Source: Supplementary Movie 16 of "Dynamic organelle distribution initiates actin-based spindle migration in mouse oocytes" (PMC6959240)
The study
The authors ask how the actin nucleator formin-2 starts the movement of the meiosis-I spindle from the oocyte centre toward the cortex, and what part the organelles around the spindle play. They combine live imaging, mRNA or siRNA injection, optogenetics and a mathematical model.

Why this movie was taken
It belongs to a set in which mitochondrial dynamics or transport is altered. From its place in the text and figure order this should be a live oocyte overexpressing Mitofusin 1 (MFN1), used to increase mitochondrial fusion; the file itself has no treatment label, and Drp1 knockdown is the less likely alternative. Green: mitochondria. Magenta: chromosomes, whose position the authors use to track spindle movement. The spindle itself is not labelled. Single panel, confocal; a white circle is drawn around the field, probably the oocyte outline. 21 frames; the printed clock runs from 00:00 to 02:00, read as hours:minutes, so about 6 min per frame. No scale bar.

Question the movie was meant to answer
With MFN1 overexpressed, how are mitochondria distributed over time, and do the chromosomes change position?

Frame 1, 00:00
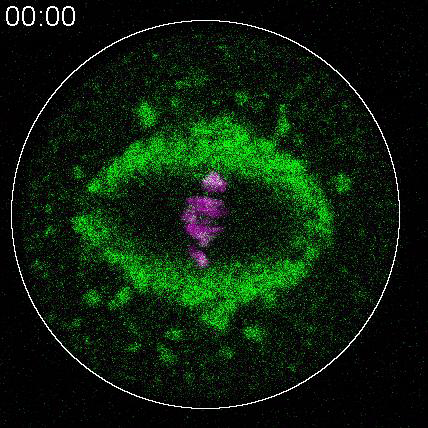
A mouse oocyte in meiosis I must move its spindle from the centre to the cortex so that division yields a large egg and a small polar body. The study's model is that formin-2, on probably ER-derived vesicles around the spindle, nucleates actin that pushes against a surrounding layer of mitochondria. The reaction force acts on the spindle, and a small imbalance between its sides can grow into directed movement. Overexpressed MFN1, the likely treatment here, tethers and fuses outer mitochondrial membranes, so the experiment probes whether a more joined-up layer can still rearrange and let the spindle move.

The oocyte appears to be in metaphase I or late prometaphase before migration: its chromosomes form a ragged plate close to the cell centre, with one group at each end slightly apart from the rest. The unlabelled spindle presumably fills the elongated, mitochondria-poor space crossing the plate, its poles toward the tapered ends. Most mitochondria form a dense shell around that space, thick beside the plate, thinner around one pole and interrupted near the other; smaller clusters lie in the outer cytoplasm. That gap is a possible asymmetry, but one optical section cannot show whether it is a true opening, nor whether neighbouring mitochondria are fused or merely crowded.

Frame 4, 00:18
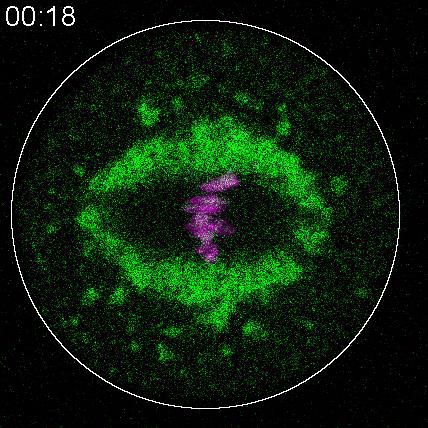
The spindle is not yet migrating: over 18 minutes the chromosome plate stays near the cell centre. It shifts by only about 1% of the oocyte's diameter toward the thinly covered pole while the outer mitochondrial clusters stay put, so this small displacement is through the cytoplasm rather than drift of the cell. The chromosomes are active within the plate. The group at one end stretches and tilts along the presumed spindle axis, while the group at the opposite end briefly splits in two, then lies closer to the main plate. Paired homologs pulled toward opposite poles by kinetochore microtubules would probably jostle like this, although chromosomes rotating or crossing the optical section could look similar.

The mitochondrial shell is also being remodelled locally. Around the pole that was thinly covered, the continuous band breaks up, leaving a clump separated from one flank, while the gap near the other pole persists but narrows. If MFN1 is overexpressed, the layer has therefore not become rigid. The outer clusters barely move, which argues against strong cytoplasmic streaming so far.

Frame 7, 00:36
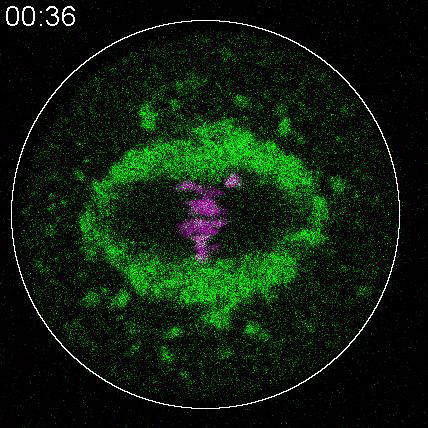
The spindle still has not set off. The small shift of the chromosome plate seen at 00:18 is reversed by 00:36 while the outer clusters stay still, so the plate has rocked about the cell centre rather than begun to travel. Any imbalance of force across the spindle is too small or too short-lived to produce a sustained movement.

The mitochondria, meanwhile, form a more even enclosure. The gap at one pole fills with a thin band, and at the opposite pole the detached clump rejoins the arc, leaving only a narrow break beside one flank. The earlier openings were therefore transient, or lay partly outside this section, rather than a lasting asymmetry. More complete cover at both poles would probably balance the pushing forces, but actin is not visible here.

By 00:30 the stretched chromosome group at one end of the plate resolves into a compact body and a thinner mass nearer the opposite pole, and they stay apart. The rest of the plate does not separate, so this is not anaphase; poorly aligned bivalents or chromosomes crossing the section are likelier than early homolog separation.

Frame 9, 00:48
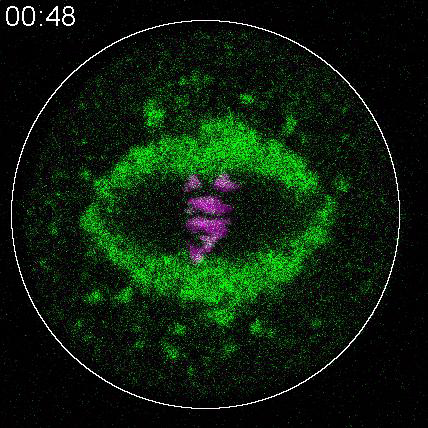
The spindle still has not left the centre. The chromosome plate shifts slightly toward one pole, but the scattered outer mitochondria move by a similar amount in the same direction, so this is most likely drift of the whole oocyte rather than migration through the cytoplasm.

Chromosome alignment has probably improved at the loose end of the plate. The two separated bodies there come closer by 00:42, when a thin mass of chromatin bridges them, and keep that shorter spacing at 00:48 although the bridge is no longer in view. This approach strengthens the case against anaphase and fits bivalents being drawn back to the equator by kinetochore microtubules, although rotation could also shorten the apparent gap. The opposite end bends into a hook.

The mitochondrial clump that projected inward near one pole merges into a smooth, tapering arc. The tip of that arc advances little beyond the drift of the whole cell, so its new shape is better explained by mitochondria spreading locally, or by a slight tilt of the spindle, than by spindle elongation. Narrow breaks remain near both poles, so neither pole is clearly the open one.

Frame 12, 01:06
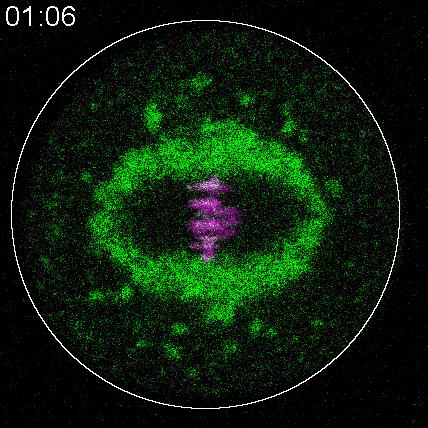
The spindle remains central at 01:06, while chromosome alignment improves at the loose end of the plate. The two bodies there join into a long bar along the presumed spindle axis by 00:54, which then shortens into a compact mass over the equator. This suggests a bivalent whose homologs stayed linked while kinetochore microtubules pulled them toward opposite poles, although another chromosome entering the section could fill the gap. The opposite end straightens from its hook, but a fainter body appears beside the middle of the plate at 00:54 and remains as a bulge, so alignment is still incomplete.

The mitochondria close ranks around both poles: the narrow breaks fill by 01:06, after a brief reopening on one side at 01:00, and the tapered ends of the shell draw inward and become rounder. The enclosure shortens along the presumed spindle axis, which speaks against spindle elongation; spindle tilting or local mitochondrial rearrangement is likelier. Most outer clusters are nearly stationary, but one near a pole moves toward the shell by about 2% of the oocyte's diameter, so mitochondria are probably being drawn in locally. With cover similar on both sides, the pushing forces are probably still close to balanced, if formin-2 actin is active. Whether MFN1-driven fusion helps seal the shell cannot be resolved here.

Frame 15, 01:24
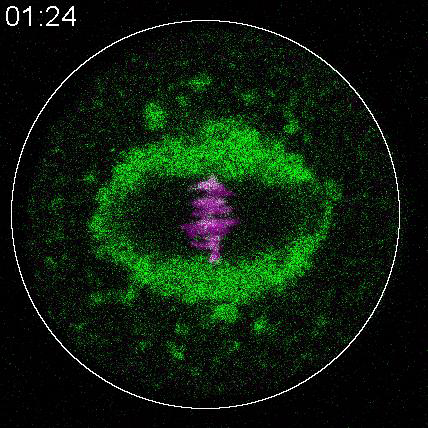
The spindle is still central at 01:24, but its chromosomes are settling into a tidier metaphase-like plate. The mid-plate bulge is gone by 01:12, and most of the chromatin now forms short bars lying along the presumed spindle axis, as expected of bivalents under tension from opposite poles. A bivalent was probably drawn back to the equator, although it could have left the section. The small body at one end of the plate swings aside and then realigns, so that end is still mobile.

The mitochondrial cover becomes uneven again. The shell around one pole comes to a point at 01:12, then thins and nearly breaks at one flank; the opposite pole keeps a broader band. The outer cluster beside the thinning pole continues inward and touches the shell by 01:18, so shell and cytoplasmic mitochondria exchange material, or at least contact, just where the cover is weakening. The enclosure lengthens very little, so spindle tilt or local mitochondrial rearrangement is a likelier cause than spindle lengthening. The balanced cover at 01:06 was therefore temporary. In the study's model such an imbalance could start migration, yet the plate makes no net advance toward either pole.

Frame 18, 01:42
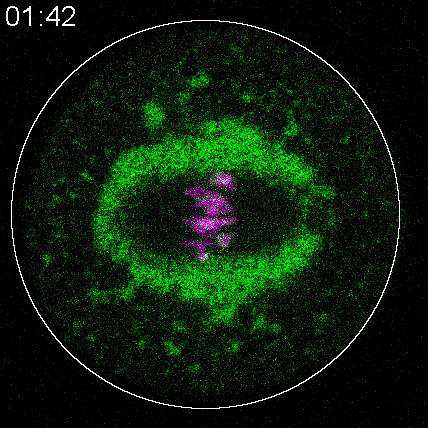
The spindle remains central at 01:42, with the chromosome plate making no net advance toward either pole, but the plate's tidiness did not last. The chromosomes pack most closely around 01:30; by 01:36 a compact body rounds off at one end, and by 01:42 it sits apart, displaced toward the thinly covered pole. Near the opposite end another small body separates to the same side. The rest stays at the equator without forming two sets, so this is not anaphase. Bivalents probably still oscillate on kinetochore microtubules, though rotation through the section could also open these gaps.

The mitochondrial cover stays lopsided, and the weak side weakens further. The thin arc around one pole fades to a sparse haze between two thicker flanks, while the band at the other pole stays continuous without gaining material. With about 15% less mitochondrial signal at the weak pole, this imbalance is about as large as the opposite one at 00:00. In the study's model it could bias the push on the spindle, yet no movement follows, perhaps because the force is too weak or cover outside this section compensates. A clump beside one flank of the shell becomes joined to it, but contact here does not prove membrane fusion.

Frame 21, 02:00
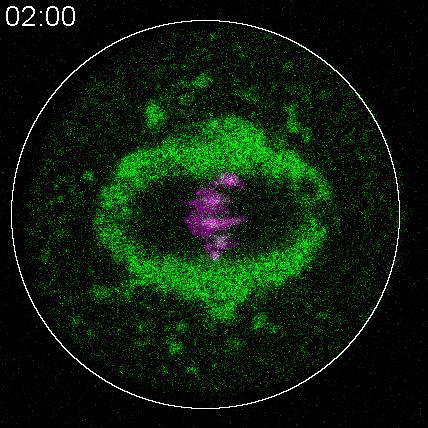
The spindle ends the two-hour record still at the oocyte centre: relative to the outer mitochondrial clusters, the chromosome plate has advanced by no more than about 1% of the oocyte's diameter. Its chromosomes remain mobile. The small body that had separated near one end rejoins its neighbours by 01:48, and that group then draws into a compact cluster, as bivalents being pulled back to the equator would. A mid-plate bar becomes longer and thinner along the presumed spindle axis, probably a bivalent under tension, and the outlying body at the opposite end stays offset. No two chromosome sets form, so anaphase has not begun.

The mitochondrial imbalance narrows but keeps its side. The flanks close in around the sparse pole, and the outer cluster that had reached the shell there becomes part of one flank, leaving a narrower break; the other pole remains continuously covered. The same pole has therefore been the weaker one since 01:24, for more than half an hour, without the plate leaving the centre. An uneven mitochondrial layer in this section is thus not enough to start migration, perhaps because the push is weak or the layer is more even in depth. Without actin, a control or known meiotic timing, delay cannot be distinguished from failure.

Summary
In the study's model, formin-2 nucleates actin around the meiosis-I spindle. The actin pushes against a mitochondrial layer, and unequal reaction forces can drive the spindle toward the cortex. In this oocyte, probably overexpressing MFN1, mitochondria surround a clear, spindle-shaped space throughout, densest on the flanks beside the chromosome plate. The shell is dynamic at the poles: a gap near one pole (00:00) closes by 00:36, cover is nearly even at 01:06, and the opposite pole thins by 01:24 and stays the weaker one to the end, with a narrow break at 02:00. The enclosure also ends about a tenth shorter along the presumed spindle axis; at the initially open end the shell moves inward and its gap fills. One outer cluster near the later weak pole moves in and joins the shell. The plate rocks by about 1% of the oocyte's diameter, for example toward one pole by 00:18 and back by 00:36, but makes no sustained advance; its larger later shift is shared by most outer clusters, so that part is probably drift of the whole cell. Individual chromosomes separate from the plate and rejoin it, probably as bivalents pulled by kinetochore microtubules. No anaphase occurs.

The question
The movie answers descriptively, but only partly as a test of MFN1. Mitochondria remain concentrated around the presumed spindle for two hours, with a minority in scattered outer clusters. Their polar cover changes, as 00:00, 00:36, 01:06, 01:24 and 02:00 show. Chromosomes rearrange within the plate, but the plate as a whole does not migrate: its position relative to the outer clusters is the same at 00:00 and 02:00 to within about 1% of the oocyte's diameter. This fits blocked or delayed migration, but also an oocyte filmed before migration was due. In the study's own simulation (Supplementary Movie 10), the spindle moves little in the first 90 minutes and covers most of its distance after two hours. The shell itself is not evidence of excess fusion either, because mitochondria gather around the spindle after nuclear envelope breakdown in ordinary oocytes (PMC11095938), and loss of the fission factor Drp1 has also been linked to clumped mitochondria and failed spindle migration (PMC9747930). The treatment is inferred, fusion is not resolved, and there is no control, actin signal or meiotic timing, so the movie cannot show that excess fusion caused the stasis. Movement through the optical section would also be missed.

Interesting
First, the weakly covered pole switches sides between 00:00 and 02:00, and the second imbalance lasts more than half an hour without moving the plate. Brief asymmetry alone is therefore not a full explanation; the push may be too weak, or cover outside the section may balance it. I am fairly sure of the switch and its duration in this section and unsure of its meaning. Volumetric imaging with an actin probe, or optogenetic formin-2 activation on one side, would test it.

Second, most outer clusters keep their arrangement for two hours, yet one moves in by about 5% of the oocyte's diameter, mostly between 00:48 and 01:24, and joins the shell. The cytoplasm may have little streaming, with some clusters transported or pulled in locally. I am confident of the movement in this section; transport is a guess. Particle tracking in controls, with and without actin or microtubule inhibitors, would separate these.

Third, the chromosomes that separate most are at the plate's ends, beside the thick mitochondrial flanks. In other work on mouse oocytes, bivalents at the outer part of the spindle equator stretch later and appear to be pulled less strongly, although oscillations are more pronounced in the inner part (PMC12457643). Weaker biorientation at the edge, or crowding by the shell, could therefore contribute. Confidence is low because rotation could mimic this. Tracking kinetochores in three dimensions, then locally displacing mitochondria, would test it.

